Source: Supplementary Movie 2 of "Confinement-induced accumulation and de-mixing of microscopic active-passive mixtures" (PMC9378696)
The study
The authors mix passive polystyrene beads (about 10 µm in diameter) with the swimming, two-flagellated green alga Chlamydomonas reinhardtii (strain CC-125, cell radius about 4-5 µm) in thin microfluidic channels (14-20 µm deep, 50-200 µm wide), and study how the swimmers affect the beads' motion and where the beads are found.

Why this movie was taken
It follows a single bead, with its trajectory drawn on it, among several algae. Bright-field imaging, no fluorescent marker; light below 765 nm was filtered out to prevent phototaxis. Single panel: a straight channel between two side walls. The object carrying the coloured trail is the tracked bead. In a paper figure, trail colour gives mean frame-to-frame speed (blue slow, red fast); the movie probably uses the same code, but this is not stated. Recorded at 10 frames per second; stated scale 0.55 µm per pixel, but the file appears enlarged, so the bead diameter is a safer guide. Many file frames are repeats; no printed clock.

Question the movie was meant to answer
How does a single passive bead move over time, and what, if anything, happens to it when algae come near?

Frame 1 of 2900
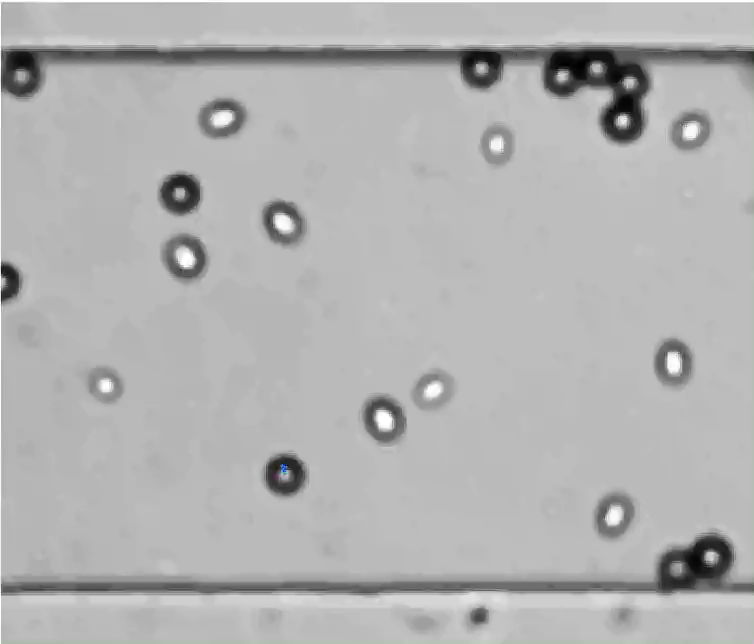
Living swimmers share a confined channel with inert particles that can move only if something else moves them. Each Chlamydomonas cell, an oval with a bright, lens-like centre here, normally pulls itself forward by beating two anterior flagella in a breaststroke at roughly 50 Hz, typically swimming near 100 µm/s; the flagella are not resolved. The polystyrene beads, the darker round rings, have no motor. A 10 µm bead in water should diffuse thermally by only a fraction of a micrometre per second, so larger displacements would point to a cell's flow field, direct contact, or background drift. With phototaxis suppressed, the cells have no light cue to steer by, and the movie asks how their chance encounters move one bead.

About ten algae are scattered through the channel, pointing in various directions, with no obvious collective alignment. Their differing contrast probably reflects different depths. The tracked bead sits in the interior, toward one side wall, with no alga touching it; its trail is a tiny mark within its own outline, so almost no displacement is recorded yet. Most other beads already lie at the side walls, singly or in small clusters. That hints at accumulation or sticking there, but one frame cannot show how they arrived.

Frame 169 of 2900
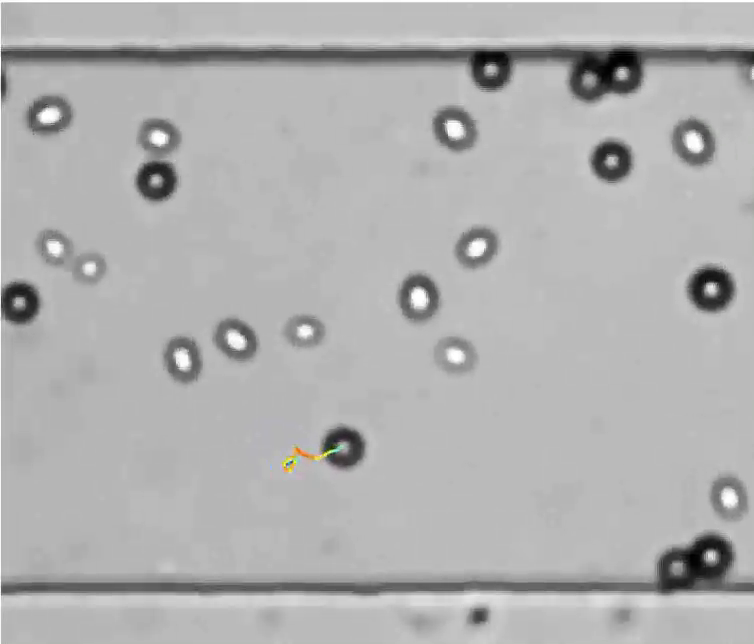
The tracked bead switches from near-rest to a sudden displacement, as expected if the algae drive its larger moves. For most of the interval it only creeps by about 0.4 diameter, even as a faint cell passes about 0.6 diameter away. Two encounters then follow closely. An alga coming from behind reaches its mid-channel side within about a quarter diameter, and the bead recoils and returns. Next a cell arrives from ahead, passes within about 0.2 diameter of the mid-channel flank, and the bead jumps along the channel the opposite way, ending about one and a half diameters (15 µm) from its start. It moves past that cell, so a push from behind does not explain this step; flow and flagellar strokes cannot be separated here. Other interior beads do not share the jump, arguing against bulk drift.

Algae also loosen the four-bead cluster at the upper wall. A cell works in among the beads and then stays against one of them as it travels about three diameters into the interior; the bead nearly stops once the cell leaves, as expected for a push without inertia. Another separates later, after a second cell approaches. This weakens my earlier suggestion of sticking for this cluster: at least some wall beads can be freed.

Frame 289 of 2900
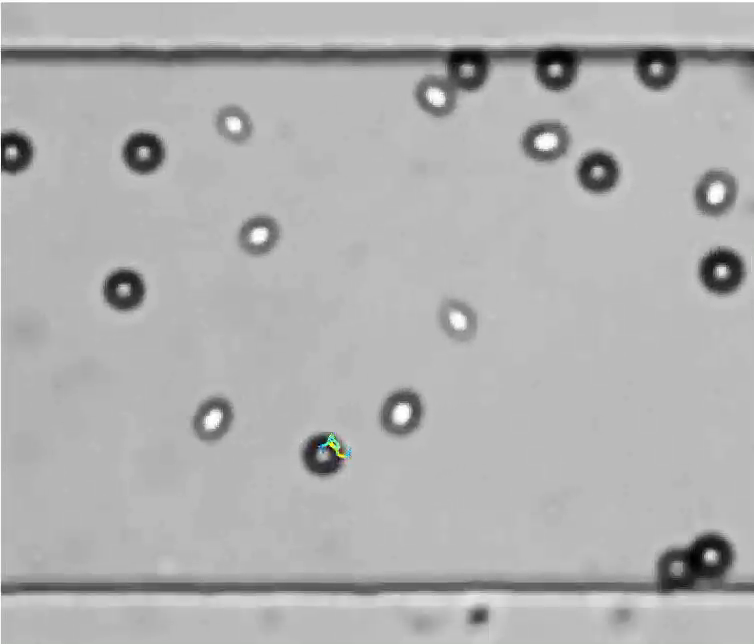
Even near-contact with an alga does not always carry the bead far. One cell rounds the tracked bead's leading side at about 0.45 diameter, and the bead backs off by about 0.65 diameter along the channel and toward mid-channel. A second cell then all but touches its mid-channel and trailing sides, yet shifts it only about 0.3 diameter. As that cell swims away behind it, the bead drifts about 0.4 diameter the same way, ending a little under half a diameter (4-5 µm) back along the channel. Probably heading and depth decide whether a swimmer only stirs the bead or carries it. The earlier jump has dropped off the trail, which evidently shows only recent positions.

An untracked bead, farther from the fixed lower pair, shows the stronger outcome: after a smaller shift it moves about one and a half diameters while an alga sits against its trailing side, then nearly stops once the cell has gone, which fits a contact push without inertia.

At the upper wall, the touching pair separates and the beads slide along the wall as algae work among them, but none leaves. Being at the wall therefore need not mean adhesion, although the unmoving lower pair may be stuck.

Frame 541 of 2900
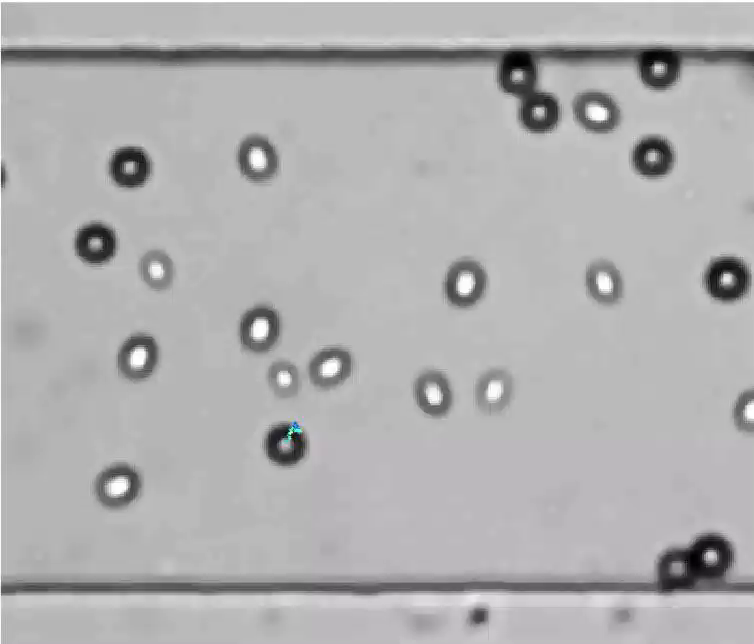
The algae keep moving the tracked bead in small, reversible steps that mostly cancel, so it gains little net distance. It retreats about 1.2 diameters toward mid-channel in two steps, each as an alga swims past its flank toward the lower wall, no closer than about 0.4 diameter. The bead thus goes the opposite way to the swimmer, which fits displaced fluid or an unresolved stroke better than a body push. It pauses, then loses most of that gain as a faint cell comes within about a quarter diameter of its mid-channel side and another within about 0.4; this time it moves away from the cells. It ends about 0.95 diameter (9-10 µm) from where it began, mainly along the channel.

A neighbour farther from the fixed lower pair is moved harder: it shifts with an alga against it, returns, then moves about two diameters, partly with a cell against its trailing side.

At the upper wall, a cell sits behind the end bead as that bead slides about 1.5 diameters into its neighbour, as expected from a push. The touching pair then pivots until the second bead hangs off the wall, so swimmers can assemble bead contacts as well as break them. In contrast, the lower pair does not budge even with an alga apparently touching it, strengthening the case for adhesion.

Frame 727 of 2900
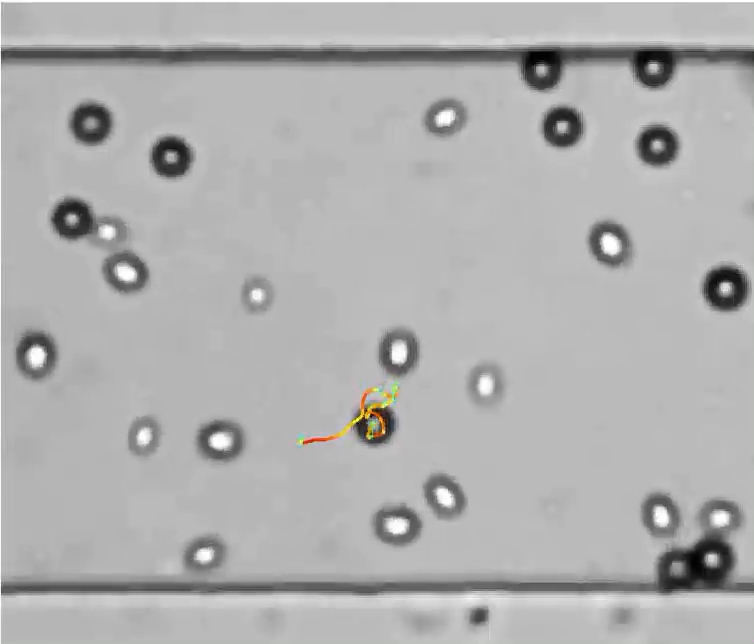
A single alga turns the tracked bead's local shuffling into a long excursion. At first several cells press on it from different sides, some touching it, and it traces a tight knot about one diameter across with little net gain. Then an alga coming from the lower wall closes to about 0.2-0.35 diameter on its wall-facing, trailing side and stays close as the bead travels about 2.5 diameters (25 µm), first along the channel and then obliquely toward mid-channel. The fastest step is about one diameter between successive recorded frames, near swimming speed at 10 frames per second, so the cell is pushing or entraining the bead, not just stirring it with one stroke. In other work with this alga, rare close encounters entrained smaller particles over tens of micrometres (PMC4992151). The bead slows as the cell falls behind; later cells then almost touch it, and it loops back by about 0.7 diameter.

At the upper wall, the newly formed pair quickly separates, so that contact was not durable.

The lower pair still does not move, but the cell beside it also stays put and may not be swimming, making it a weak test of adhesion. A second alga arriving there does not shift the pair either.

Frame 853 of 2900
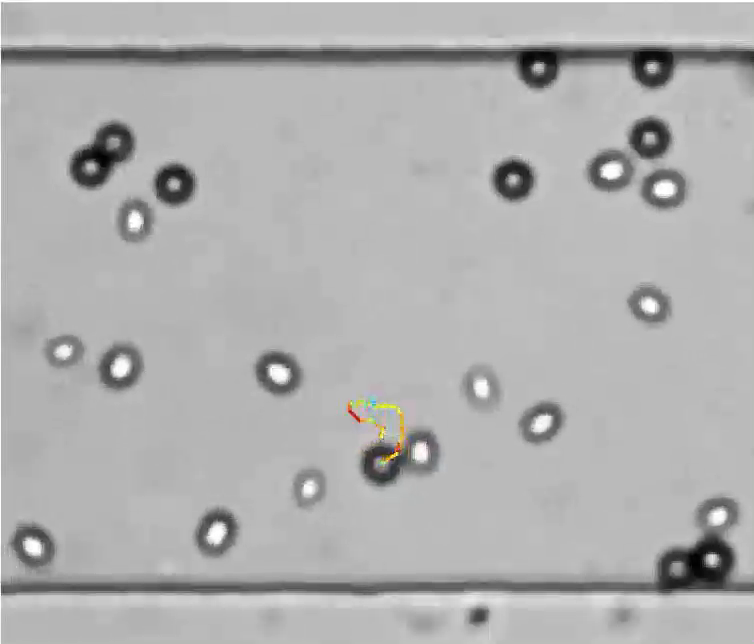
Algae redirect the tracked bead by rounding it almost in contact. One cell comes up on its trailing, wall-facing side, passes touching over its mid-channel side and rounds its front. The bead recoils first about half a diameter toward the lower wall, then about one diameter obliquely backward, before settling near where it was and almost stopping. Late in the interval a second alga does the same with more effect: from behind it moves the bead about 0.7 diameter along the channel, then, against its mid-channel flank, drives it about 1.4 diameters (14 µm) toward the lower wall. The hooked trail turns as the cell moves round, as expected from a moving contact push. The net shift is still only about one diameter.

Nearby algae also carry an untracked bead off the upper wall cluster by about 1.7 diameters; a cell is touching it midway. Farther along, away from the fixed pair, two beads are brought together with a cell beside them, and the pair soon shifts and rotates. Their outlines overlap, so they may lie at different depths.

The lower pair stays fixed. One faint alga near the tracked bead also only wobbles in place, so probably not every cell is a free swimmer.

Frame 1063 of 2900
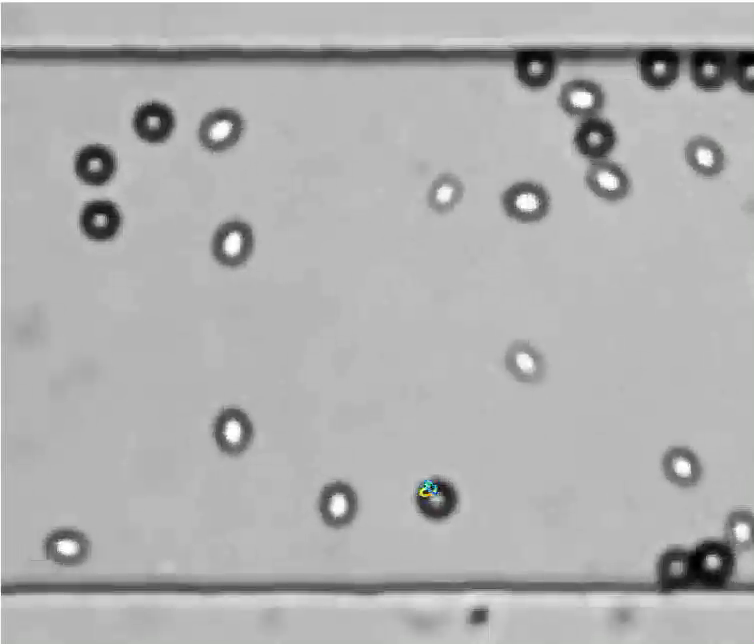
After the last push the tracked bead creeps rather than jumps. It drifts about 1.4 diameters along the channel in many small steps, starting toward the side where the alga had been touching it, as that cell swims off toward the lower wall. A push by that cell does not explain the move; drag in its wake and the combined flow of swimmers more than a diameter away are guesses. Midway a faint cell darts to within about 0.3 diameter of its leading, mid-channel side; the bead recoils about 0.4 diameter and soon regains it. In the later quiet spell, with no alga seen closer than about 1.5 diameters, it does little more than jitter. The net shift is about 1.6 diameters (16 µm), leaving a gap of about 1.5 diameters to the lower wall.

At the upper wall, a bead with two algae on its mid-channel side moves back against the cluster, and an alga is pressed against that side as it later comes to sit on the wall. This shows that swimmers can deliver beads there as well as free them.

Away from the fixed pair, the overlapping pair comes apart as a cell works beside it, so that contact was temporary too.

The lower pair holds firm through another alga's visit. The long-stationary cell there is finally displaced or replaced, which the pair is not, further favouring adhesion of those beads.

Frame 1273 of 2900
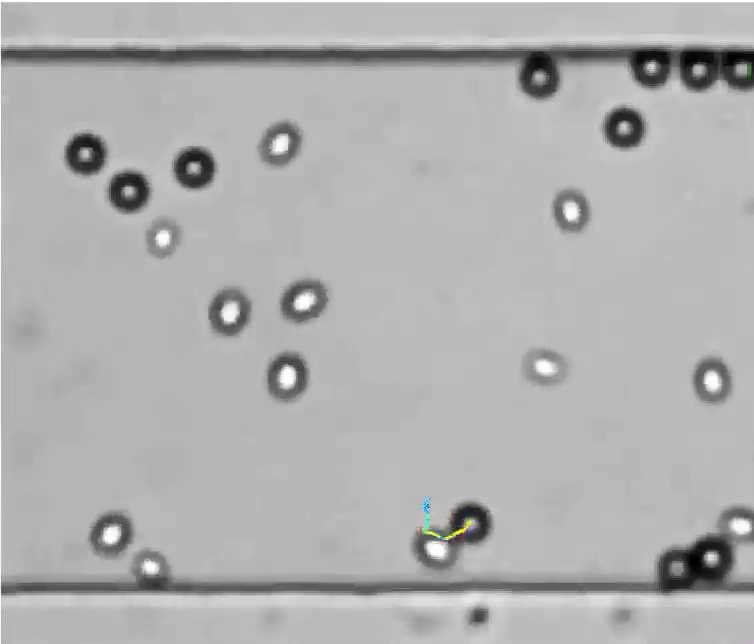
An arriving alga sets the tracked bead moving again. The bead barely moves at first, even as a faint cell passes about half a diameter from its wall-facing side, but another cell within about 0.4 diameter of its mid-channel side then knocks it about 0.45 diameter along the channel and toward the wall. It next creeps about half a diameter toward the lower wall as an alga approaches behind it at 0.8-1 diameter; flow from that swimmer is a guess. Finally the cell closes to about 0.1 diameter and stays there over several recorded frames, first behind and then under the bead, which goes about one diameter (10 µm) along the channel. The trail's last leg points directly away from that cell, a clear contact push, and it lifts the bead slightly off its course to the wall.

Farther along, away from the fixed pair, a faint alga wedges among three loose beads. One shifts roughly 1.6 diameters, partly sideways to the cell, which suggests flow or flagella as well as pushing; motion then slows once the cell leaves.

The free bead near the upper wall shifts briefly, then stays almost still after its two algae depart, a useful no-contact comparison. The lower pair resists yet another visitor.

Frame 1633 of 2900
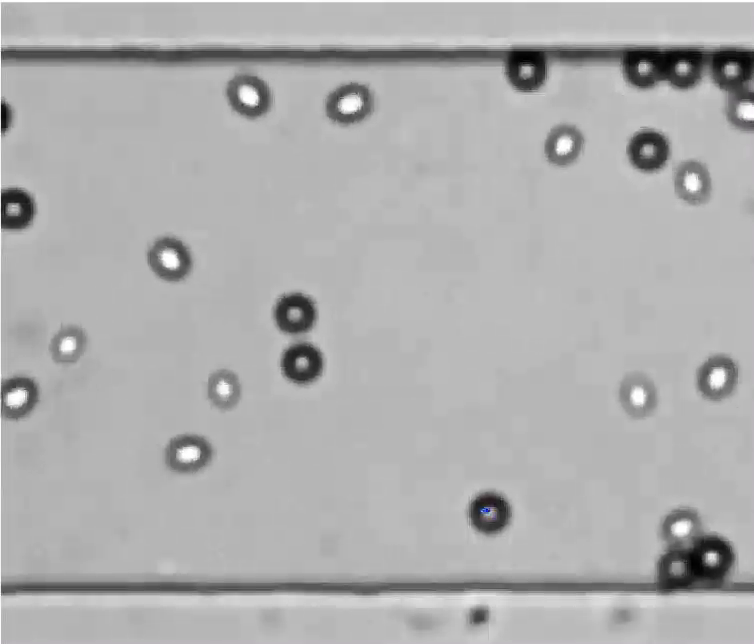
Swimmers stir the tracked bead without carrying it far: it traces two small loops, each about half a diameter wide, then stays almost still. The first loop comes as the alga that had pushed it keeps rounding it, within about 0.2 diameter, from its wall-facing side to its leading side. A faint cell then touches its wall-facing side and knocks it about 0.4 diameter toward mid-channel, from which it returns at once. The second loop comes as another cell passes on that side at about 0.35 diameter. In other tracer studies more distant flow also drives loops (PMC4992151), but here cells are seen close by. The bead ends only about 0.55 diameter (5-6 µm) from its start. In the quiet spell an alga comes within about 0.4 diameter and still barely moves it, so proximity alone is not enough.

Farther along, where algae crowd around loose beads, two beads end at least four diameters from where they were. They touch, part, touch again and rotate, with no lasting bond.

At the upper wall, three beads slide and pack together with an alga beside the end of the row. The endmost later separates with a cell there again, but none leaves. The lower pair stays fixed beside another lingering cell.

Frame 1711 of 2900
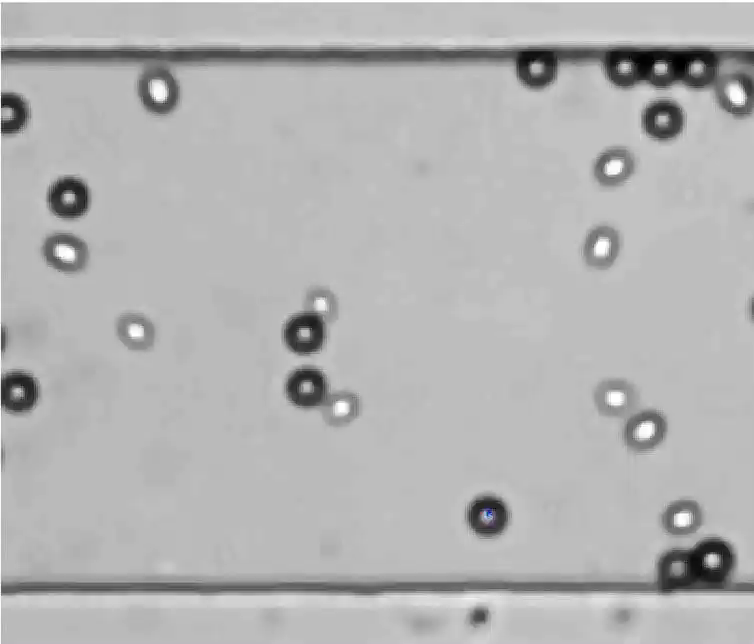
The algae supply almost no useful motion to the tracked bead: one faint cell approaches to a gap of about 0.8 diameter, and the bead only jitters within its own outline. This fits weak forcing at a distance, although depth and heading may matter too.

In contrast, a single cell probably drives three wall beads together. The two inner beads first close up on the end bead; the packed row then slides about 0.8 diameter (8 µm) along the wall, fastest at the end, with an alga almost touching its trailing end. Contact can thus pass a push down a row. The free bead beside it shifts about 0.8 diameter toward the wall, mostly early, while algae are near.

The two mid-channel beads separate, the larger step coming as a faint alga sits about 0.6 diameter from the one that moves more. They later draw partly back together as a faint alga reaches the outer side of each, consistent with opposing pushes.

The lower pair remains fixed beside its lingering cell.

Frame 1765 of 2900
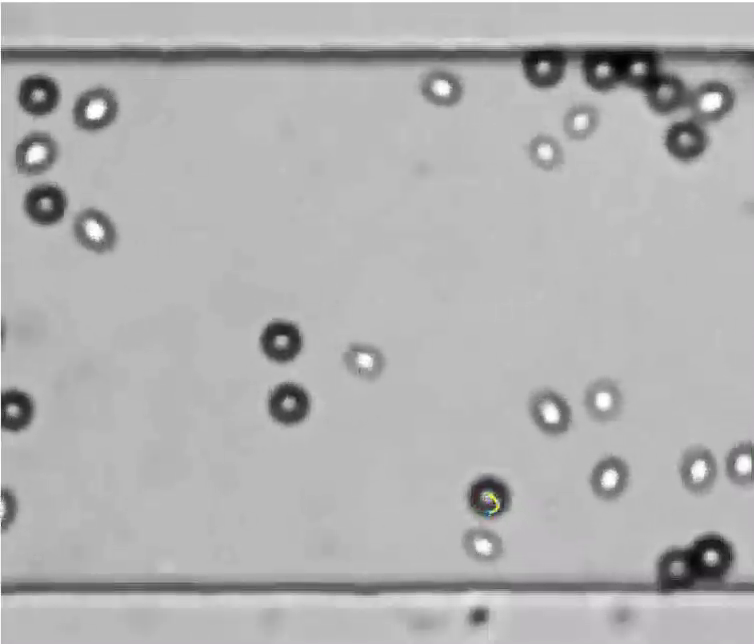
The tracked bead is turned away from the lower wall by a single encounter. It only jitters until a faint alga, coming along that wall, touches its side; it then shifts about 0.45 diameter (4.5 µm) toward mid-channel. The arced trail first leaves the contact side, then bends as the cell shows up on the wall-facing side. A moving point of contact would explain that curve, though flagella or flow could contribute.

Between the two mid-channel beads, another faint alga wedges in and opens their spacing by about 0.6 diameter. With a cell then against the upper bead's outer side, the gap closes again, supporting the opposing-push reading.

At the upper wall, the row slides further with a cell at its trailing end, until the end bead slips about 0.6 diameter off the wall while still touching its neighbour. Probably the compressed row buckles. The free bead first joins the row with a cell behind it, then separates.

The lower pair stays fixed as its lingering visitor apparently departs.

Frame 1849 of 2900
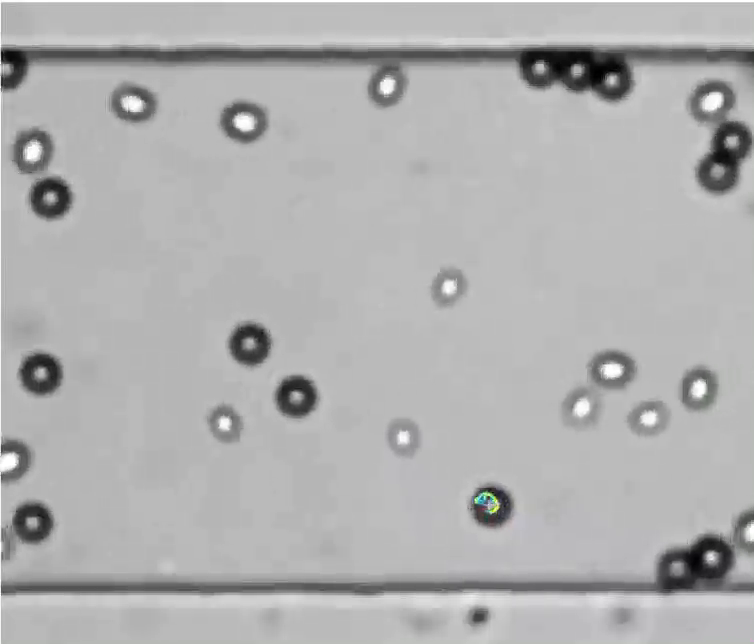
The algae give the tracked bead another cancelling stir. The cell that had just touched it keeps rounding its front, and the bead recoils about 0.3 diameter along the channel. A faint cell then comes within about 0.3 diameter with little effect. The bead recovers as another passes about 0.5 diameter from its wall-facing side, and it ends only about 0.15 diameter (1-2 µm) from its start.

Elsewhere the forcing is stronger. The end bead at the upper wall leaves its row, meets the free bead, and the pair rotates; it ends about 2 diameters from its start. The alga beside them stays almost fixed, so a cell held in place with beating flagella may be pumping fluid rather than following through with its body. The remaining row packs by about 0.6 diameter with no alga caught touching its trailing end, weakening my contact-push account there.

At the end of the channel away from the fixed pair, a bead with algae nearby crosses about one diameter to the upper wall, then slides along it. A faint alga slips between the mid-channel beads, moving one about 0.85 diameter away. The lower pair resists further visitors.

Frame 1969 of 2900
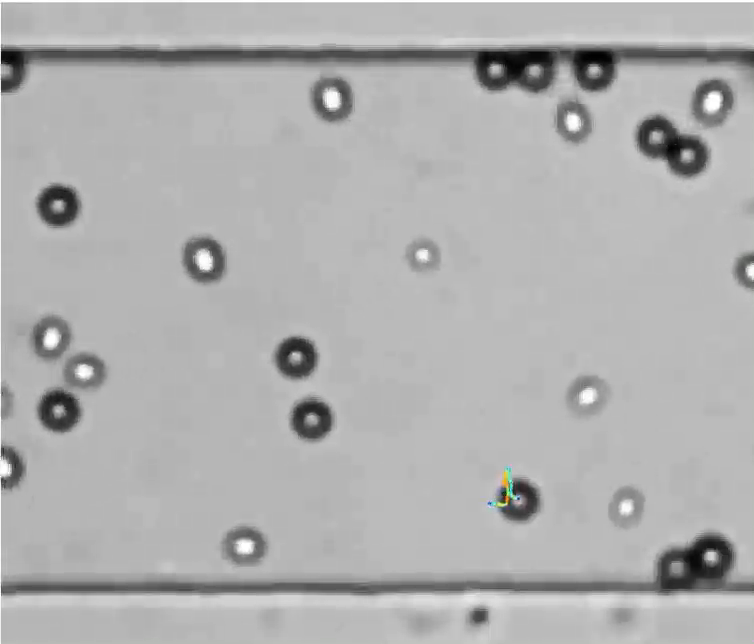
A close encounter drives the tracked bead out toward mid-channel, and most of that gain is then undone. An alga first touches its trailing side as the bead shifts along the channel; it and a second cell then sit against its wall-facing side, and the bead ends up about 0.85 diameter (8-9 µm) farther from the wall. The trail's two legs, along the channel and then toward mid-channel, fit a moving contact push. As the cells leave, the bead slips back about half a diameter with none caught on its mid-channel side; drag or flow from the departing cells is a guess. A faint cell then passes about half a diameter from its leading side, and it returns a little farther. Net shift is about 0.65 diameter along the channel.

At the end away from the fixed pair, a bead makes a larger out-and-back trip, reversing away from two algae touching it.

At the upper wall, an alga wedges into the buckled row, splitting off the end bead, which returns to the wall. The free pair keeps turning and shifting beside the nearly stationary alga, compatible with pumping. The lower pair stays fixed.

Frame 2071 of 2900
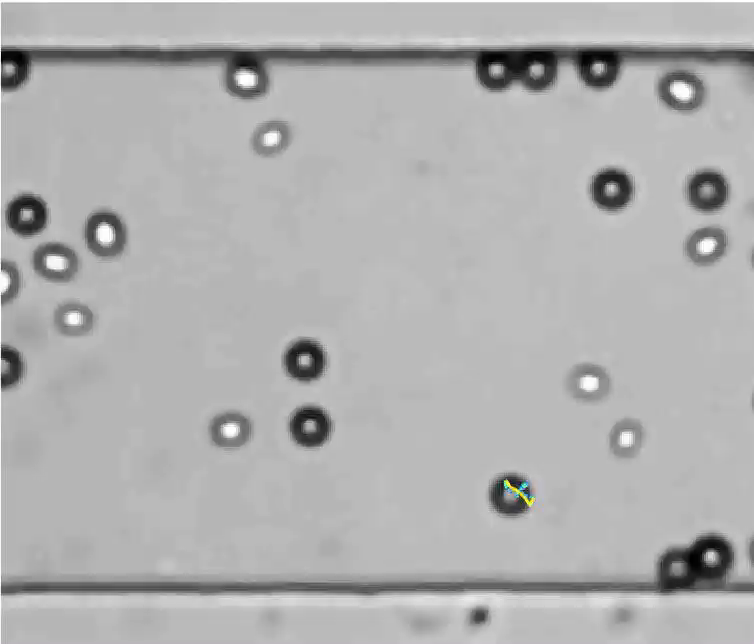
An alga gives the tracked bead another contact-like push, again with little lasting gain. The bead first shuffles by about 0.4 diameter toward mid-channel and back, as a cell passes on its wall-facing side no closer than about 0.6 diameter. Later a faint alga comes from behind to within about 0.2 diameter, crosses its mid-channel side and rounds its front to the wall-facing side, almost touching it. The bead jumps about 0.7 diameter (7 µm), and the trail's long leg points away from that cell's last positions. It then slips partly back once the cell has gone, ending only about 0.3 diameter from its start.

At the end away from the fixed pair, an alga comes up against an interior bead, which shifts about 0.75 diameter to the opposite side, as a push predicts.

The free pair splits to a spacing of about 2.3 diameters; during part of this, a cell lies on the wall-facing side of the bead moving away. At the upper wall, the end bead closes on the row with a cell behind it, then retreats once the cell leaves, so the packing does not last.

The lower pair withstands another near-touch.

